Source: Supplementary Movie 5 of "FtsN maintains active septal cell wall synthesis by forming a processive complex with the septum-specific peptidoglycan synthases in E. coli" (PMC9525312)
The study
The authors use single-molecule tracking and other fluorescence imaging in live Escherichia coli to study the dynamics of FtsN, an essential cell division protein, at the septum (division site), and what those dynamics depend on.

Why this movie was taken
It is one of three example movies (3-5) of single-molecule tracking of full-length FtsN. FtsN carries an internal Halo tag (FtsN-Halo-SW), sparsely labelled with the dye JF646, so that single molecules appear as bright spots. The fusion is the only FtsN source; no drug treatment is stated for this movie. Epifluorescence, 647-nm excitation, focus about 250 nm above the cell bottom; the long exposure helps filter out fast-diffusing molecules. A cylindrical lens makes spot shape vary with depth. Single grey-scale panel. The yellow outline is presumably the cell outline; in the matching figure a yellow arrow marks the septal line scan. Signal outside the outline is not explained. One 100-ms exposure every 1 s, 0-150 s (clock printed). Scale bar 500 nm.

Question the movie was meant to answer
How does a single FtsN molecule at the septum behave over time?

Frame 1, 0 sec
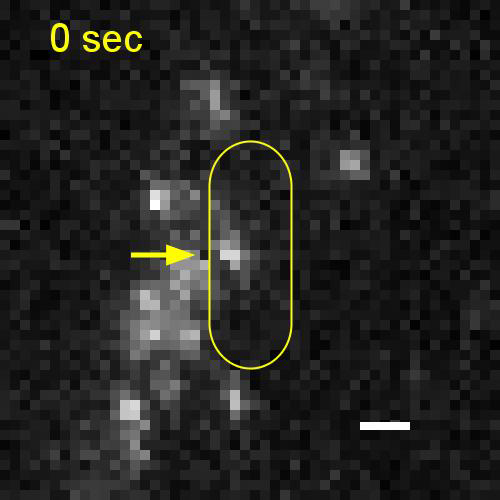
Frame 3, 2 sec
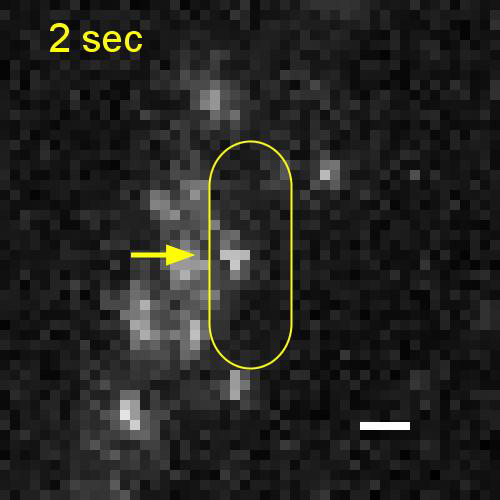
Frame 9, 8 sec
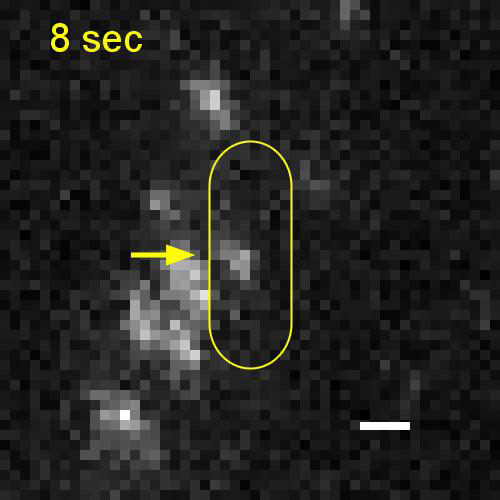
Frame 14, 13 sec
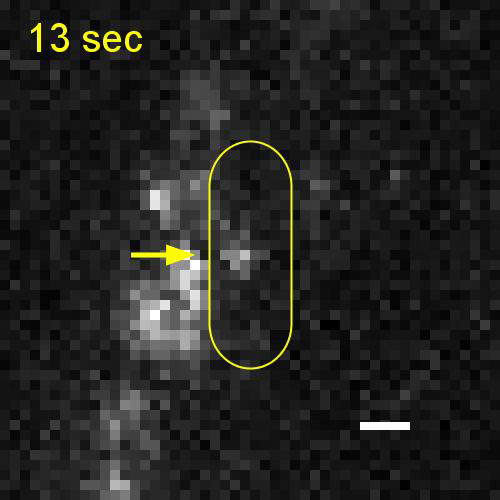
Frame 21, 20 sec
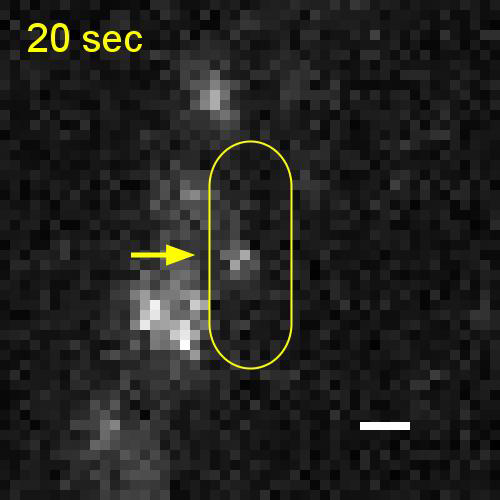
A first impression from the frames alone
One-way travel around a small, off-centre septal ring could explain the slow-fast-slow-return track. Frames (eye estimates): FtsN ranges from about 185 nm on one side of the outline's axis to about 290 nm on the other. It is slow near both extremes, fastest in between, and turns back after the second. Inference: if those extremes are the edges of a ring about 480 nm wide, centred about 50 nm off the drawn axis, the path to 114 s is about 230 degrees of arc. That averages near 8 nm/s, the speed of active FtsWI. The notes tested a ring centred on the outline and about 600 nm wide, so some of their speed states may be projection. A pause near 30-37 s is still needed, and so is the final hold.

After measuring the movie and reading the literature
FtsN probably turned back, not round the ring
In one bacterium, a single division-protein molecule crossed the division site and came part of the way back, and because its spot looked the same on both passes it more likely reversed on the near surface than travelled over the edge of a small ring to the far side.

FtsN moves around a ring of growing wall at the bacterium's waist. From the side, steady travel round a ring looks slow at the edges and fast in the middle, and a molecule going over the edge seems to turn back. The first reader asked whether that explains Movie 5.

What could settle it is missing: no image gives this septum's width and no bead calibration gives depth. Horizontal position cannot decide, since one-way travel with a pause and a reversal fit equally well.

The track is real, in one molecule of one: from about -190 to +280 nm, a pause near 28-40 s, fastest motion in the middle, a turn near 95 s, return to about +165 nm, then a hold. Two other tracking movies show no turn.

Spot shape gives indirect depth. One-way travel would put the return 350-400 nm higher than the outward pass. At matched position, shape (1.09, 1.08, 1.12) and area (0.54, 0.57, 0.53) are the same on outward pass, return and hold, and 1.5-fold broadening would have been detected. From 45 s on, a reversal explains the widths better than one-way travel, even with free focus (chi2 37.5 vs 55.1, n=36), and much better near the stated focus (38 vs 87). The authors also focused low in the cell and say side areas would not be detected.

Some measurements go the other way. Over the whole movie with free focus, one-way travel fits the widths better at the printed scale (213 vs 235, n=50), though both fit badly and the early spots sit beside a glowing neighbour. Constant depth does as well as reversal from 55 s, so the arc itself is not resolved. One choice of time window gives a 2-sigma shape difference on return. I put reversal at about 85% and one-way travel at about 8%. Why it turned is untested.

The ring size stays open. Movie bar and published plots disagree in both moving tracks, by about 1.5-1.8-fold, more than the arc formula allows for Movie 4. Spot size suggests that the movie bar is too small; cell outline and published diameters suggest otherwise.

The paper already plots this molecule as changing speed and direction (Fig. 2c), and a reviewer raised the edge problem. Its formula, X_real = R asin(X_detect/R), folds the far side onto the near side, so the plot alone could not exclude the reader's idea. Direction changes of a septal synthase are marked in vertically held B. subtilis. The finding is ordinary; the proposed explanation is not supported.

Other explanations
(a) One-way round a ring about 480 nm wide (as proposed): about 8%. For: acceptable x fit (R 245, rms 21.7 nm, 8.4 nm/s on the bar, pause and hold needed); favoured by widths if early frames are included and focus is free (213 vs 235). Against: matched spots, widths from 45 s, stated focus.
(b) Reversal with projection inflating the speed states: compatible with the main reading; about 35% that it contributes noticeably. For: constant-speed reversal on an arc fits as well as one-way (BIC 964, R 260). Against: 4-knot piecewise fit BIC 951. However, 2- and 3-knot fits are worse (1020, 982), the 4-knot choice was picked among four, and frames are correlated, so this is modest.
(c) Two molecules in succession: about 4%. No gap in the track, but integrated signal falls by about one third near 125 s, after the return.
(d) Stage drift or cell rocking: about 3%. No comparable x shift of the neighbour.

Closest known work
Nearest: PMC9525312 (opened; source) already shows this very molecule as a reversal with speed changes, and its reviews raise the projection concern. Left as new here: only a matched-position spot comparison supporting the reversal, and a note that movie and figure scales disagree. PMC10994842 (opened, passages): B. subtilis PBP2B in vertically held cells, arrows mark molecules that changed direction, so true septal reversals without this projection are known; different protein and species. PMC7840769 (opened, passages): E. coli FtsI tracked vertically with circular unwrapping; FtsZ-tracking population; 100 nm/px with a 1.6x optivar is stated for a phase-contrast experiment, not this one. PMC10390529 (opened, passages): FtsB, same horizontal unwrapping, notes 2D underestimation. PMC10994846: search result only, not opened. I found no paper on one-way septal travel misread as reversal, in a limited search.

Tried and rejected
X-only model choice: cannot separate one-way from reversal. Fixed R from 210 to 410 nm changes one-way BIC only 965-975, so x hardly measures ring size. Width model over all frames: favours one-way at the printed scale with free focus, but poor fit and early glow. y as a tilt signal: dropped as decisive because y drift may be as large. My earlier claim that the path spans about 750 nm and so refutes a small ring: withdrawn to 'scales disagree'. Kymograph arrow: agrees with neither bar nor plot. First script failed on an import.

